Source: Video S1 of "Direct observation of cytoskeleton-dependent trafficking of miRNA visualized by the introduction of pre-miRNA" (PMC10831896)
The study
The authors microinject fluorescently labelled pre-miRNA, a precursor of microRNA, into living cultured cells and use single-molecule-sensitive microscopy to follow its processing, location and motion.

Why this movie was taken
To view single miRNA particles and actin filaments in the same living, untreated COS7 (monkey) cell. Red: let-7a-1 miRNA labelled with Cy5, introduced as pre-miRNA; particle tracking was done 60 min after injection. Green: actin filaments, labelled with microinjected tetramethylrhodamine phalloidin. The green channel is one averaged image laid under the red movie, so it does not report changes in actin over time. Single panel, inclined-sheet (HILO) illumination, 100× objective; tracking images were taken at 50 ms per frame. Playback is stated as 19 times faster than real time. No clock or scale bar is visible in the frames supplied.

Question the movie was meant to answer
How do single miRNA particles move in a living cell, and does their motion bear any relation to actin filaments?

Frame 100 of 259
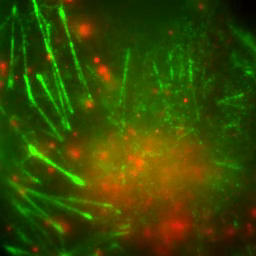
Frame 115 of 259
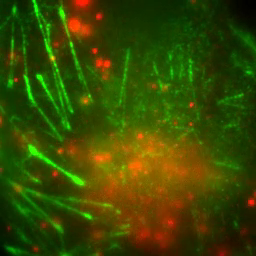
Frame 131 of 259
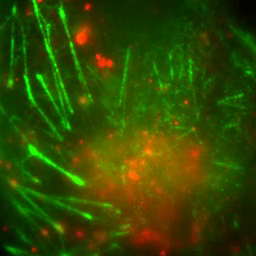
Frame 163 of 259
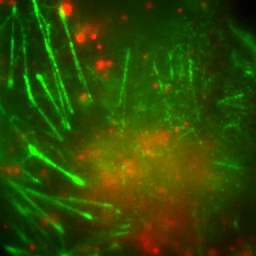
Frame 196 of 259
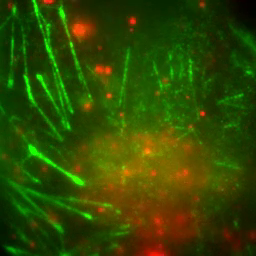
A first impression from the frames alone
A Cy5 focus stays at the end of a perinuclear actin bar for about 75 frames. Seen: a bright focus lies near the same end of the bar in every sheet frame from 126 to 200, with only small excursions, while the central cluster beside it spreads and dims. From about 148 to 185 a second focus sits a nearly constant distance away, making a stacked pair. The notes describe the haze mainly as clusters and flickering foci and do not list this among the long actin associations. Inference: the RNA body could be anchored or caged at a perinuclear actin patch, or held by an unlabelled structure such as Golgi or centrosome. Actin binding is unproven.

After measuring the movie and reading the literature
A slow microRNA spot lingers over actin
In one cell, one bright microRNA spot near the nucleus stays confined over a short actin bar for about 75 movie frames and then drifts away, but such overlap arises by chance in about a fifth of shifted actin maps and similar confinement occurs in a cell treated to disrupt actin, so what holds it is unknown.

Injected let-7a collects in a Cy5 haze beside the nucleus. The first reader saw a focus stay at one end of a short actin bar and suggested anchoring or caging by actin or an unlabelled structure.

What cannot be tested comes first. The green image is a single average, and no organelle marker or drug was applied in this cell, so no measurement here can show contact or cause.

What is seen: one focus, detected in 75 of 75 frames from 126 to 200, inside the bar outline in 92% of them. Repeats, drift and bleed-through do not explain it. It sits on the bar's upper side, about 5 px inboard of the tip, not at the end. Linking gives one track from 86 to 255, less secure before about 124. The second focus is real, but its steps are not correlated with the first.

The caging half of the idea gains support. Mean squared displacement levels off near 4 px² during 126-200, then climbs to 27 px² at lag 30 in 201-255 as the focus drifts away. Its short steps are the same on and off the bar (p = 0.53). Among the 11 comparably bright long tracks in this cell, itself included, only two are tighter. This corrects my first draft, which relied on dim tracks. The window was chosen because it looked still, so the contrast is biased.

The actin half does not gain support. This focus has the longest near-actin run of 51 haze tracks, 92 frames, yet 20% of displaced actin maps produce a run as long. Haze tracks show no preference for actin (n = 51, p = 0.61; 23 bright tracks, p = 0.54). That test misses rare events: with bright tracks it found 20% planted association in 40% of trials. In the one cell with both networks disrupted, 19 of 25 bright long tracks have tighter windows than this focus. Comparable confinement can therefore occur after actin disruption, although another cell cannot exclude contact here.

The paper already reports stationary particles as its largest class, 4451 of 6630, and perinuclear let-7a at the Golgi. It does not point to this focus. A relatively immobile perinuclear vesicle cloud is known, but the paper reports that let-7a did not localize to CD63 structures, which makes late endosomes less likely.

I conclude that one perinuclear miRNA body was confined for a time by something unidentified and overlapped actin, probably by chance. Actin caging remains possible at about one in ten. Duration in seconds is unknown.

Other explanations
1. Held or caged by the actin bar: about 12%. For: confinement ends as it leaves (1 of 1 event). Against: not at the tip; overlap run not exceptional (20% of shifts); no population preference.
2. Relay of several particles, so the long dwell is partly stitched: about 15%. For: abrupt brightening near 124-126 and a drop near 206. Against: otherwise continuous detection with small steps.
3. Stage drift, repeats, bleed-through: under 3%.
Within the best explanation, the holder is untested. Golgi/ER is favoured: the paper places perinuclear let-7a at the Golgi. An endosomal cloud is possible, but Fig. 2D reports that let-7a did not localize to CD63 structures, which counts against late endosomes. The centrosome is neither shown nor excluded.

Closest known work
PMC10831896 (source, opened): nearest. Reports stationary and confined miRNA and perinuclear/Golgi accumulation, including in this cell. Left as new: only that one such focus stays confined for about 75 movie frames while overlapping an actin bar, without proof of contact.
PMC4930482 (opened in part): a relatively immobile perinuclear vesicle cloud held by RNF26 at the ER, with release into fast transport. Similar slow-then-released behaviour; differs in cargo, no miRNA and no actin bar.
PMC11347133 and PMC4210090 (abstracts only, not opened): stationary/confined mRNAs in stress granules; Ago2 linked to endosomes by PICK1. Leads only.
No opening returned by the searches describes a miRNA focus held at a perinuclear actin bar.

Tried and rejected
Withdrawn from my first draft: "no change in mobility on leaving" (true for short steps only) and "13 of 22 tracks tighter" as evidence (mostly dim tracks; brightness-matched it is 2 of 11). The a check on/off step test swapped x and y and is discarded; redone in a check. A check centroids were pixel-locked; Gaussian refit in a check. Checks MSD values use the unfitted linked centroids. Rigid pair: rejected. Drift, repeats, bleed-through: nothing found. Limits: one cell per movie, nearest-neighbour links in a crowded haze, compressed 8-bit display pixels, no clock.

